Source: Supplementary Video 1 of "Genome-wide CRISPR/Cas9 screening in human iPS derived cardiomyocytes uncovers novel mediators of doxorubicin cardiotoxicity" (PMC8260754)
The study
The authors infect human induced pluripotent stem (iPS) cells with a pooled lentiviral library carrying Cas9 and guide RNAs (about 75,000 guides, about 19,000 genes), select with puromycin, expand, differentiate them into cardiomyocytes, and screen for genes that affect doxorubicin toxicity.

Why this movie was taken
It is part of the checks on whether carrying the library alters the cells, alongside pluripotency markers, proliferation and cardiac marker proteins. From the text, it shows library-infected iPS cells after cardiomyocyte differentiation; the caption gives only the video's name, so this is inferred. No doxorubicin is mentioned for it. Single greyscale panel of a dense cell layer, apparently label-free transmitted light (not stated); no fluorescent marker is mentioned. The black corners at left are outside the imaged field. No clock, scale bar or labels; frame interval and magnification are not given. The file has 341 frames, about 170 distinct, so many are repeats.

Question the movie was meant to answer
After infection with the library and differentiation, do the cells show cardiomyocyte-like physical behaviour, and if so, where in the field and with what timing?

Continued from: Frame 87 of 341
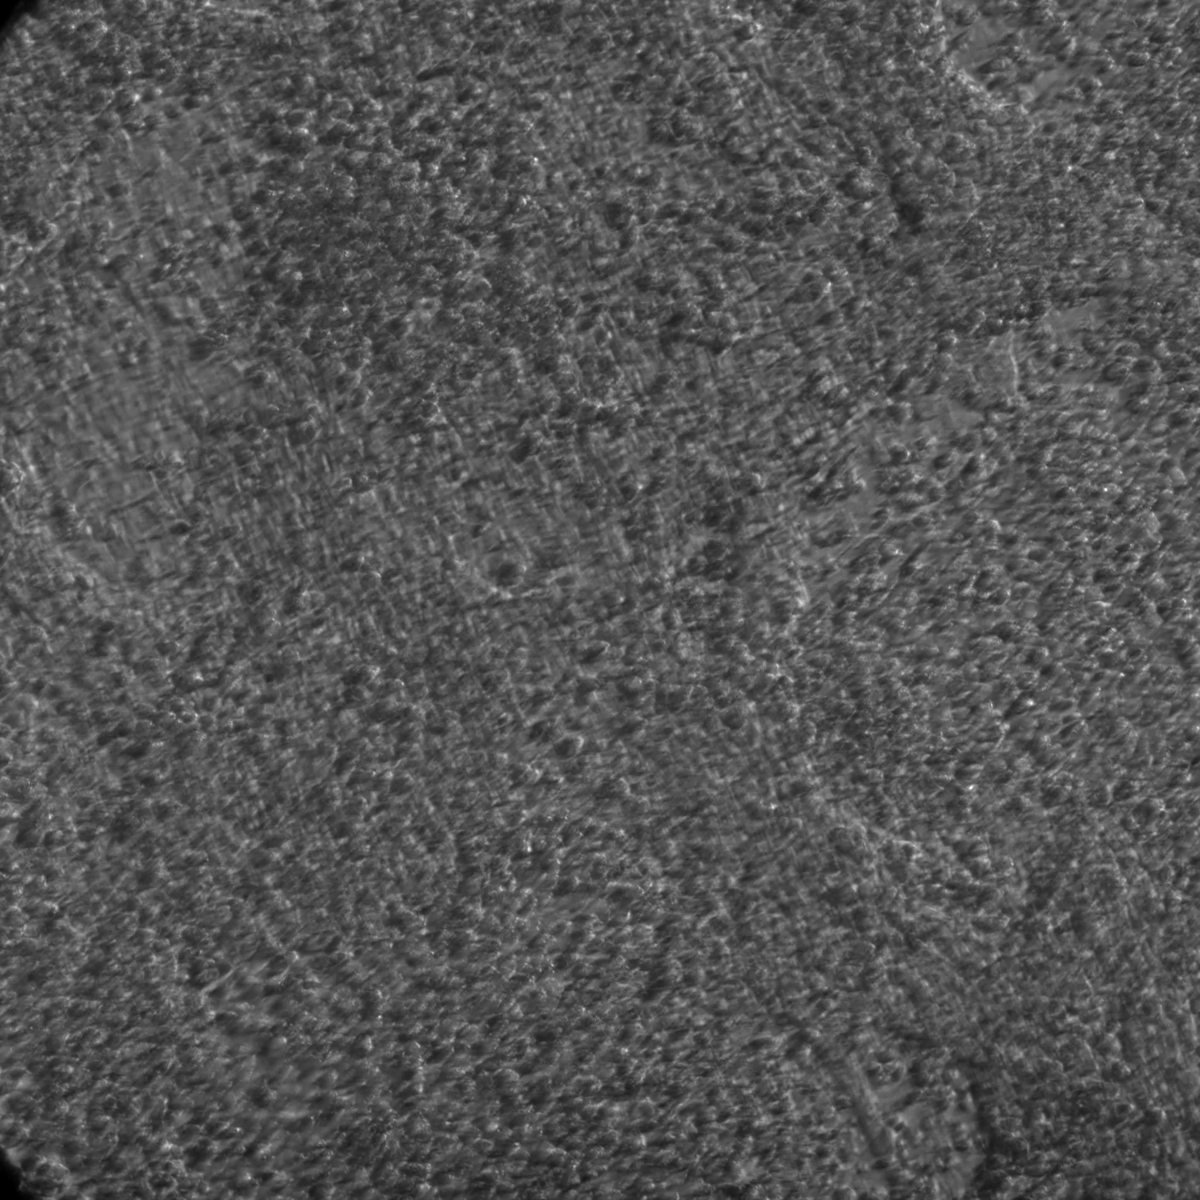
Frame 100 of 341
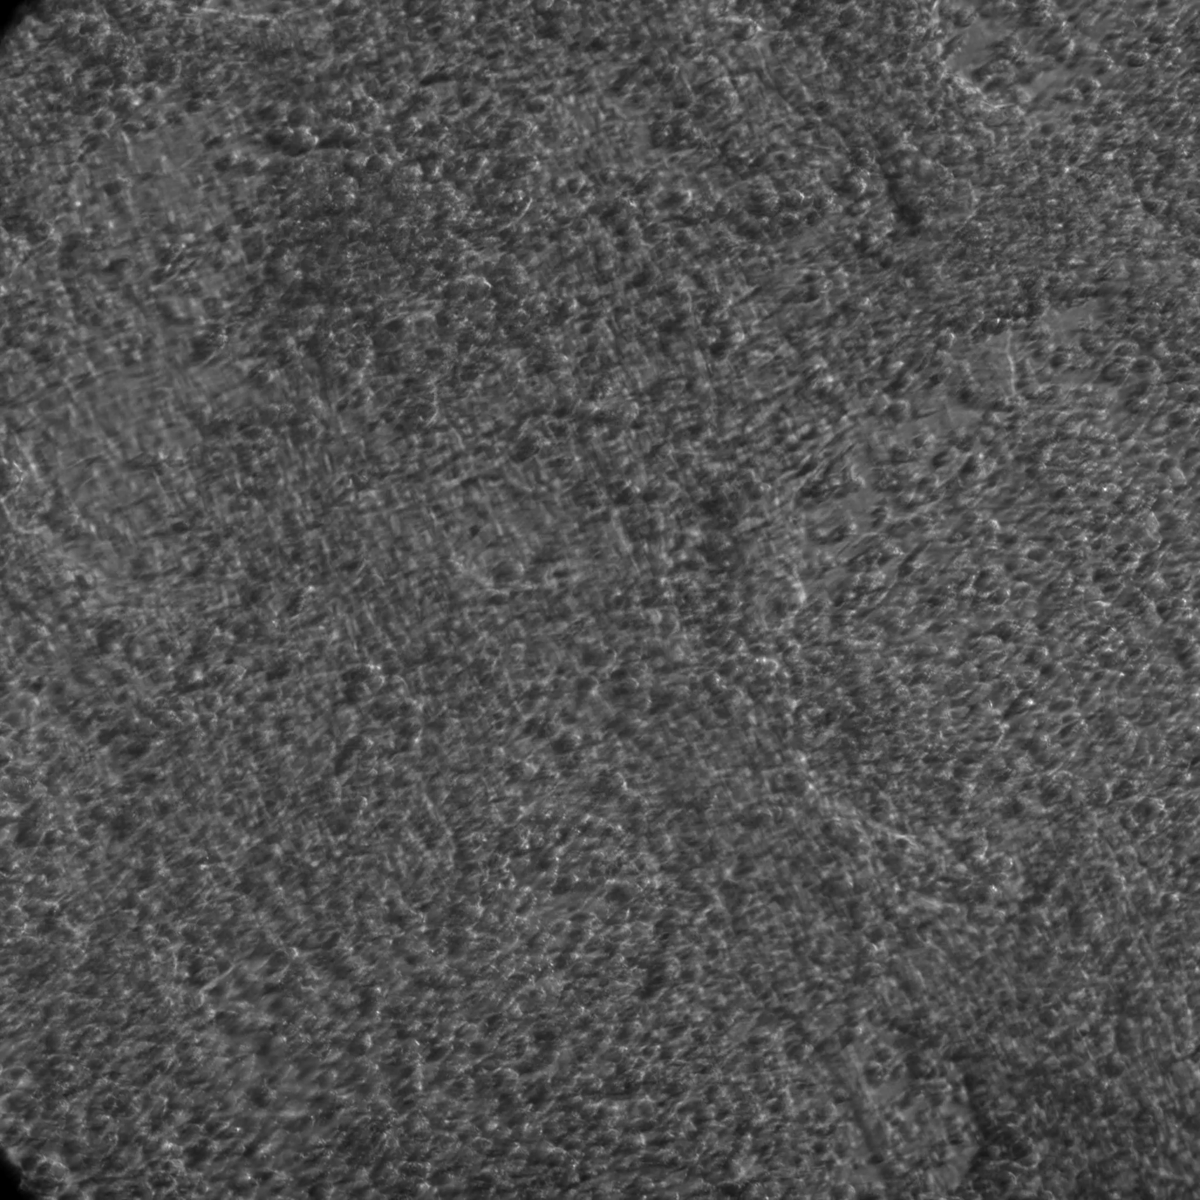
The layer finishes relaxing, rests, then begins a beat that the central cells lead. By frame 91 both territories are back near rest, and they hardly change through 99, the diastolic pause, when calcium is probably low and few myosin heads are attached. By 100 the central and upper-left cells are strongly contracted: the rounded body fades into its surroundings, the cells above it regroup along new curved edges, and the ring-like cell just right of centre reappears. The lower-right patch is only about half shortened and is still being drawn toward the centre, the reverse of the order in the first three beats.

The pacing site may therefore have shifted toward the centre after the double beat, perhaps because the late re-excitation of the lower-right patch reset its own pacing cells. In clusters of iPS-derived cardiomyocytes a stimulus early in the resting phase does lengthen the next cycle (PMC12900431).

The central beat begins about 22 file frames after the one near 76, so the delay there was not a lasting slowing. The thread-like edge and lower-left streaks hold.

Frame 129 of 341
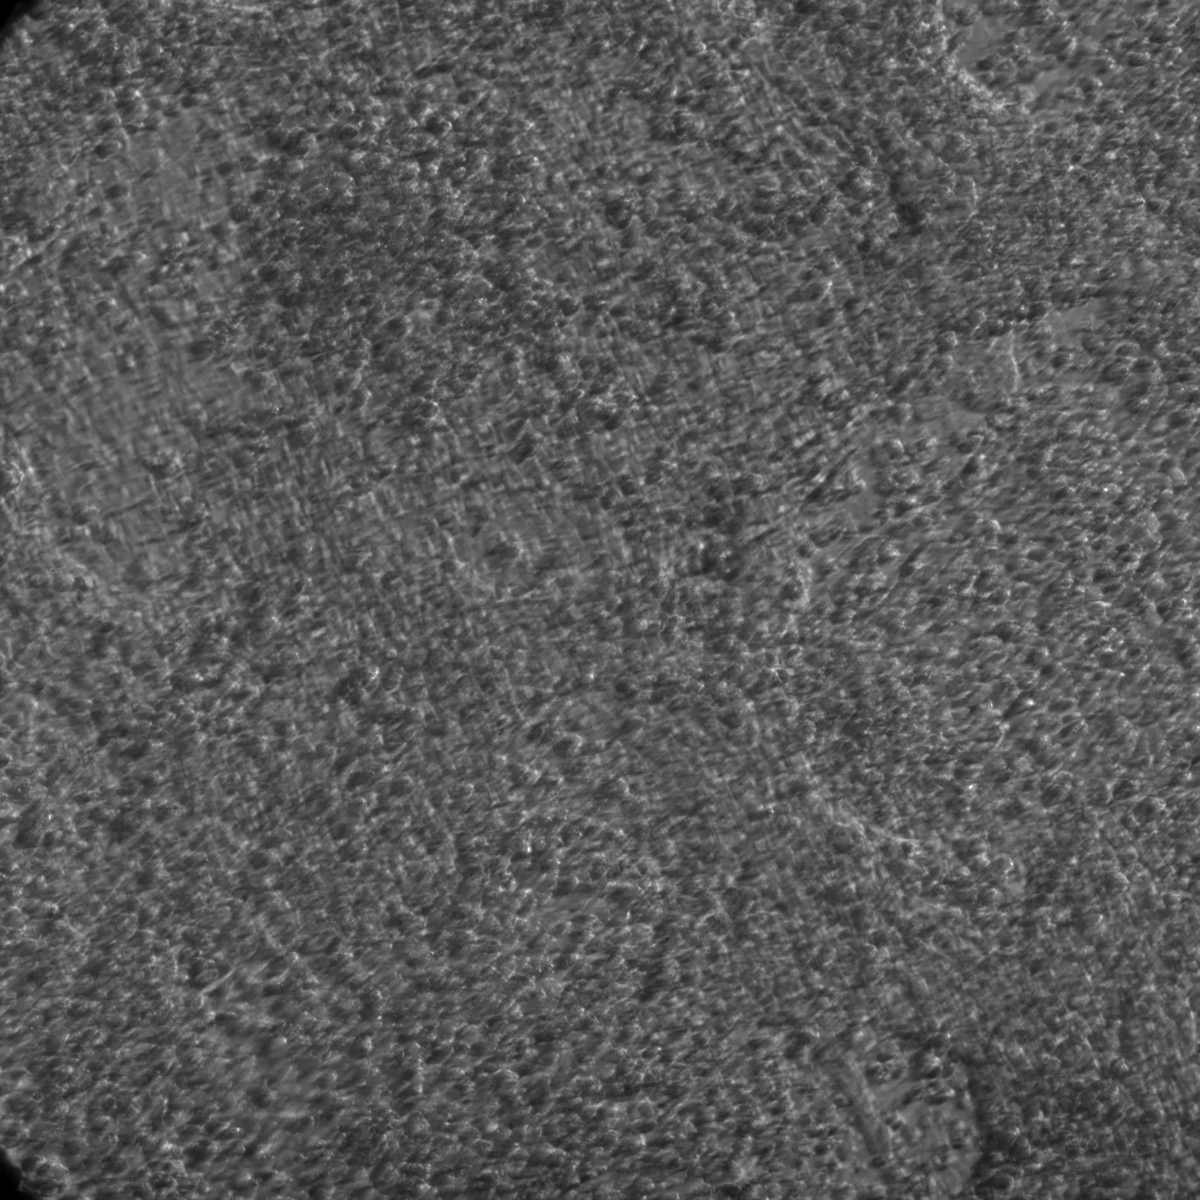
The layer completes the beat begun at frame 100, then stays relaxed for longer than the earlier rhythm predicted. Both territories are fully shortened at 104, the lower-right patch having caught up with the centre. They recoil together, about two thirds by 108, and are close to rest by 112. From 117 to 129 neither moves: the rounded body keeps its dark centre, and the ring-like cell just to the right stays indistinct.

No contraction shows near frame 119, where a cycle of about 22 file frames would place it. The pause contains several fresh exposures rather than one frozen image, and earlier contractions each spanned at least two images, so a missed beat is unlikely. Nor does the lower-right patch beat alone as it did near 70, so this looks like late pacing rather than failed spread. Possibly the centre-led beat reset the pacing cells at lower right and their recovery to threshold now sets the delay; spontaneous rhythms in immature cardiomyocytes also simply vary. The thread-like edge and lower-left streaks hold throughout.

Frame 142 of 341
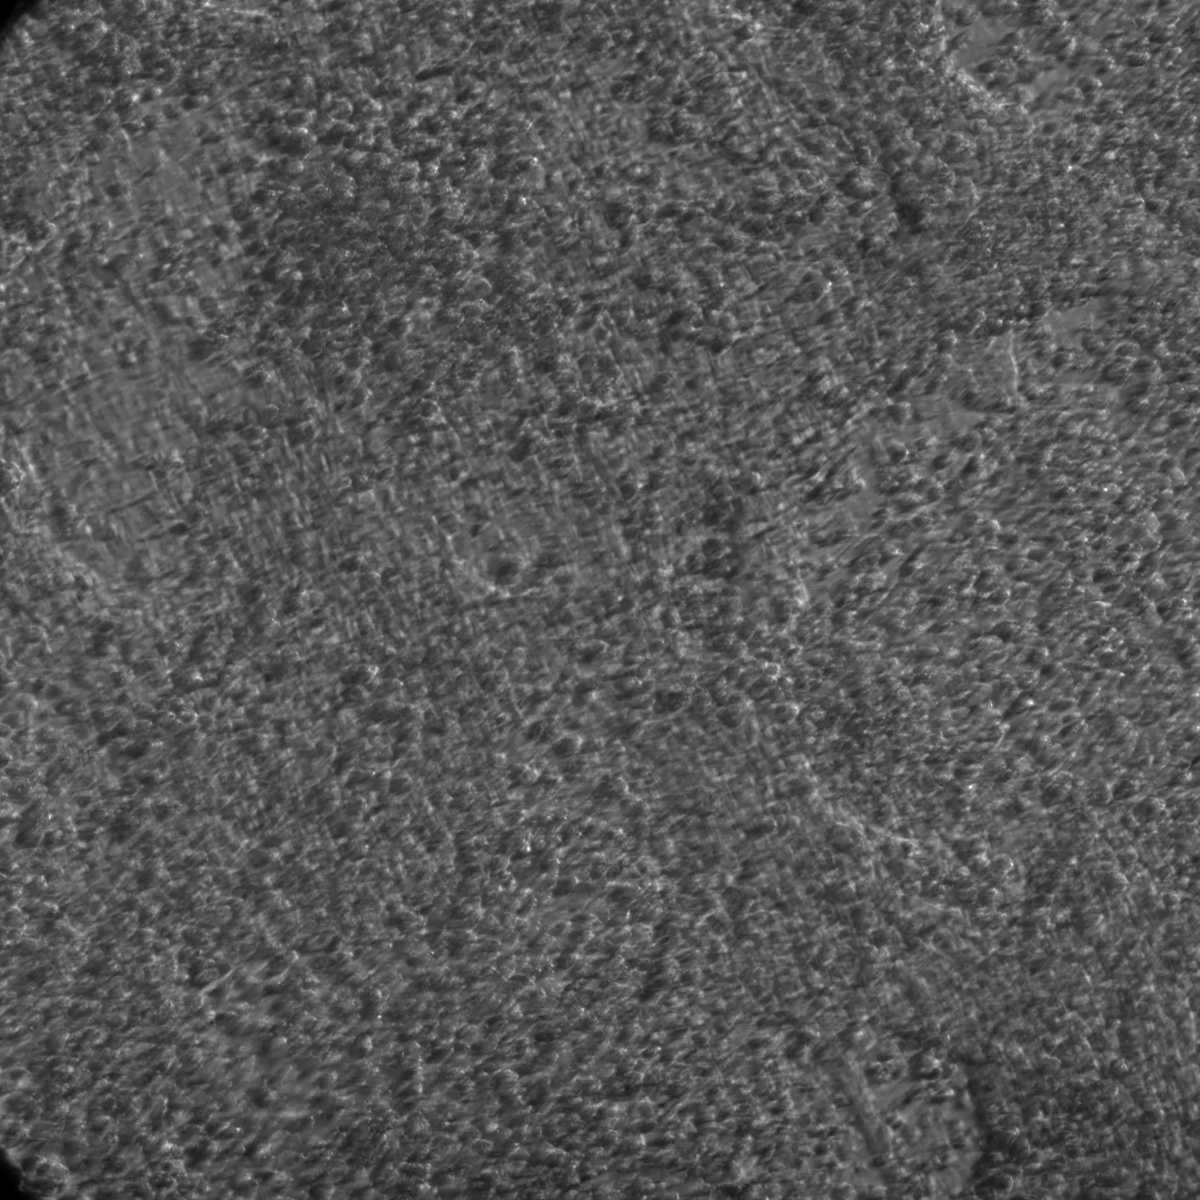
The layer beats again after the long pause, and the lower-right patch leads once more. By frame 130 it has shortened, together with the group just right of centre, while the upper-left cells are still at rest. By 134 the central and upper-left cells have contracted: the rounded body fades and the cells above it regroup. At 138 the centre holds its tension although the lower-right patch has nearly recoiled, and by 142 the centre too is about three quarters back, with the rounded body's dark centre visible but slightly off its resting place. The whole field also dims near 138, quiet areas included, which is probably illumination or exposure rather than cell thickening.

The central beat starts about 35 file frames after the one near 97, but the lower-right patch only about 28 after its last. So part of the pause reflects a change of leader: the centre fired first last time and now waits for an impulse from lower right. Slower depolarisation to threshold could supply the rest.

The smooth patch at left shifts as far as any part of the field and recoils last, so the moving region is wider than I described. Its cells may be pulled or may contract themselves. The thread-like edge and lower-left streaks hold.

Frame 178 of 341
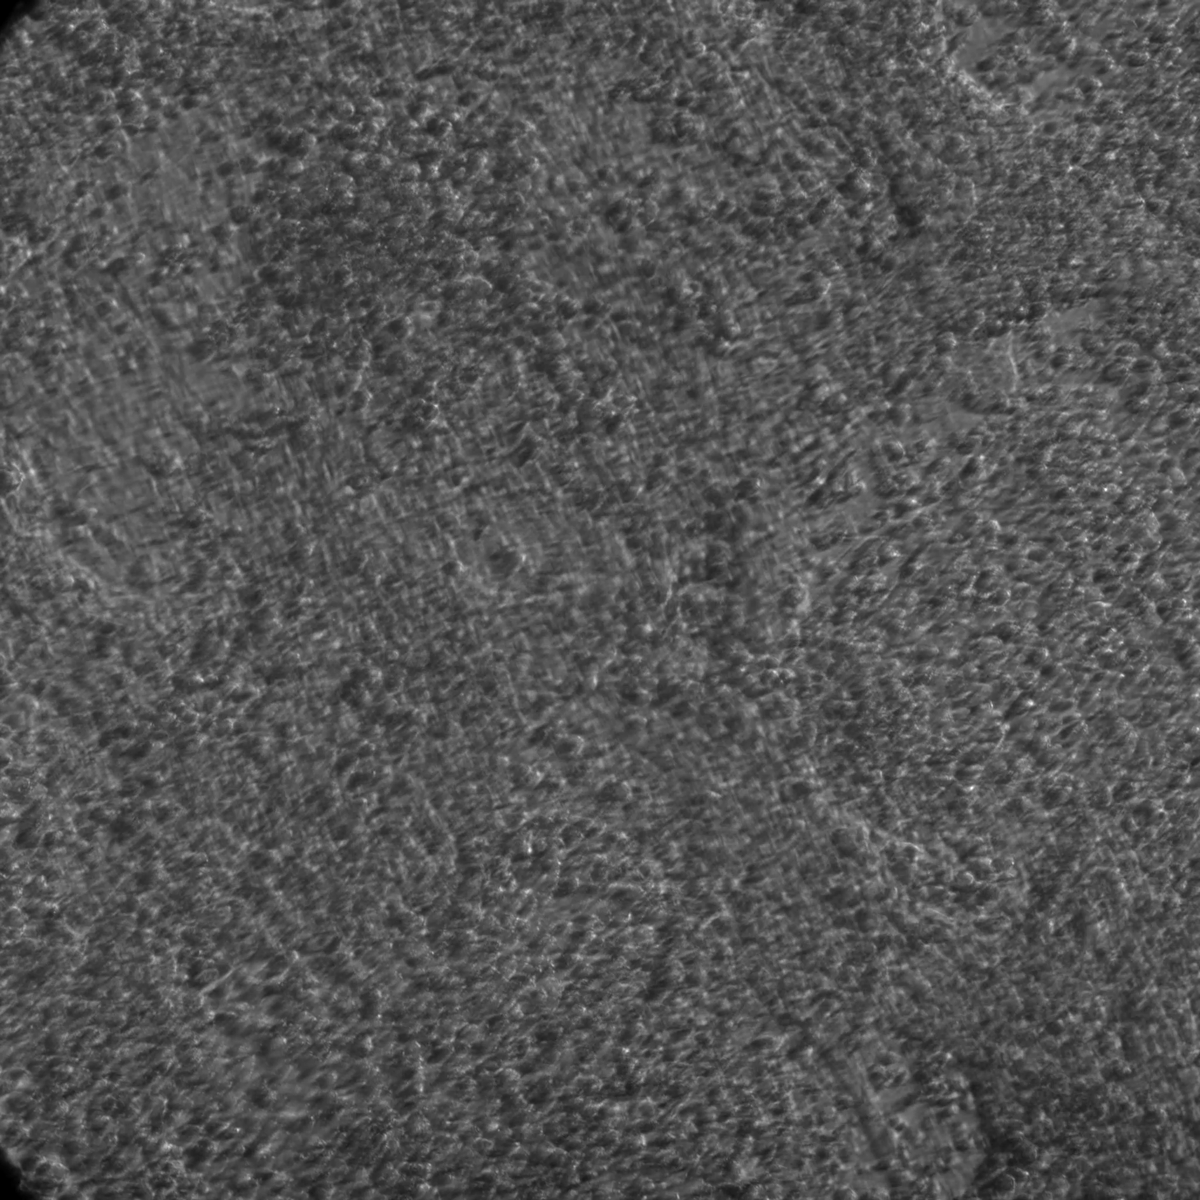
The layer finishes one beat, makes another complete one and starts a third at lower right, so the shorter rhythm has resumed. The centre is at rest by frame 147. At 155 the lower-right patch is fully shortened while the central group is only halfway, and the cells to the right of the rounded body are blurred by their own motion. By 160 the centre is fully contracted; by 164 the lower-right patch has recoiled with the centre half relaxed, and by 172 all are at rest.

At 177 to 178 the lower-right patch and the group just right of centre have shortened again, tugging the rounded body toward them, while the upper-left cells have barely moved. Excitation therefore probably enters from lower right and reaches the upper-left cells last, although tension building along the same line could look similar.

The central beats begin about 22 to 25 file frames apart here, so the long pause was not lasting slowing. With one image every four or five frames, small differences in spacing cannot be trusted. The thread-like edge and lower-left streaks remain nearly still.

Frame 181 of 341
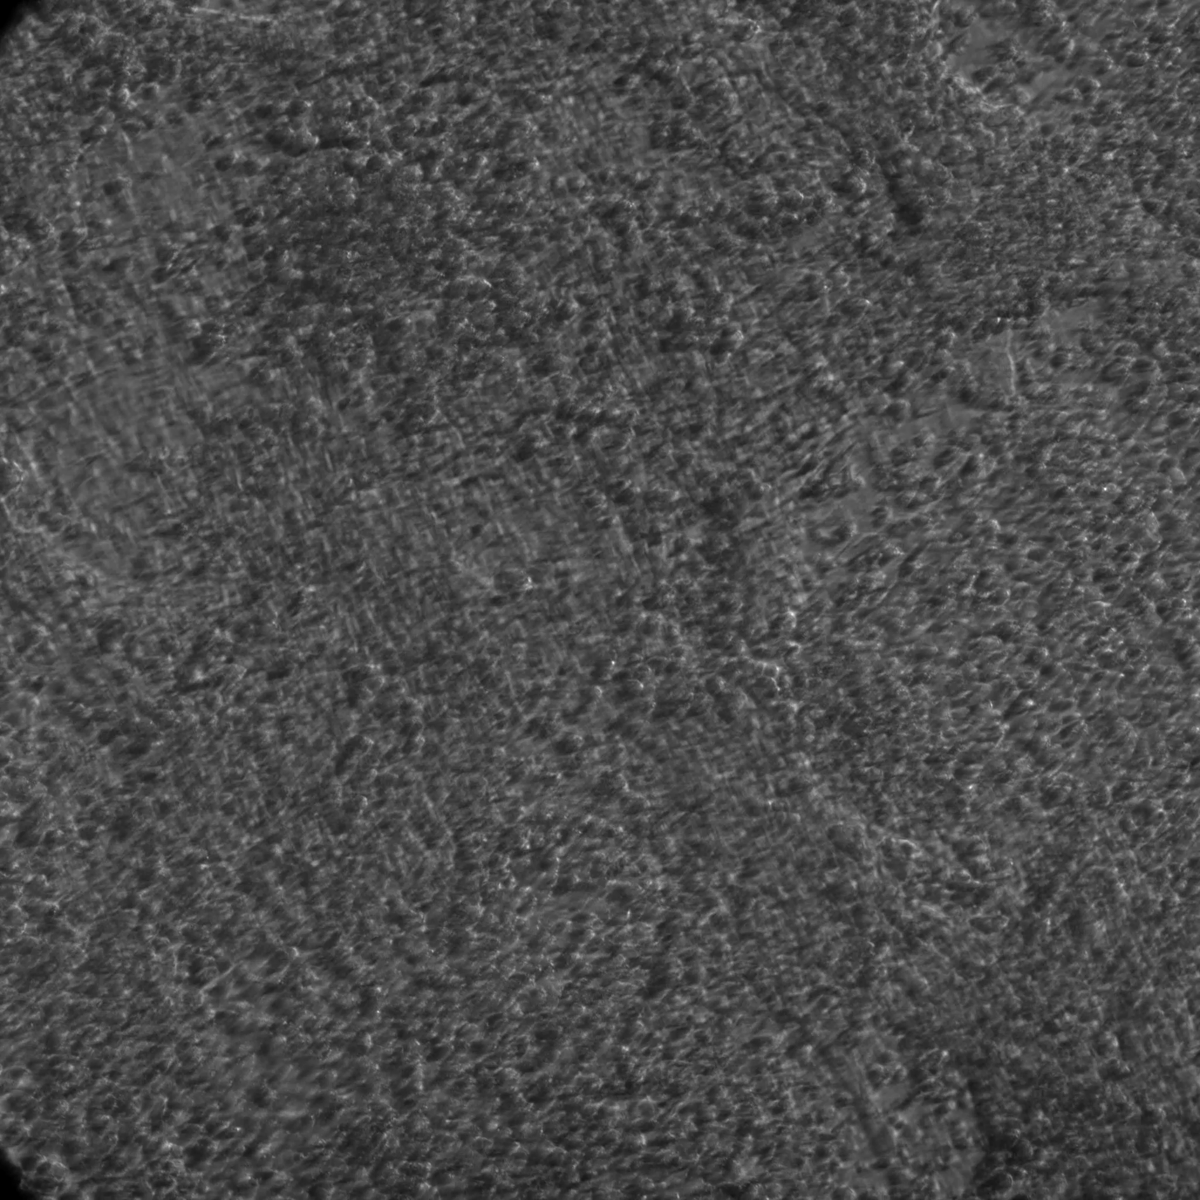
The central and upper-left cells now join the beat that the lower-right patch began, confirming a third contraction in the resumed rhythm. The layer is unchanged to frame 180 because one image is held. By 181 the upper-left cells have gone from rest to full shortening: the rounded body has lost its outline, leaving a small bright spot, the cells above and below it have regrouped, and the ring-like cell just to the right is clear, as in earlier contractions. The lower-right patch is still mostly shortened, so the two territories now pull against each other. The rounded body, first tugged toward the lower right, is carried the other way.

That reversal fits active shortening arriving in the centre after the lower-right patch, probably as calcium release re-engages myosin there, and is hard to explain as one pull growing stronger. A single step cannot show how fast the excitation travelled. The smooth patch at left shifts strongly too, without showing that its cells contract. The broad area right of centre stays still, and the thread-like edge and lower-left streaks stay nearly fixed.

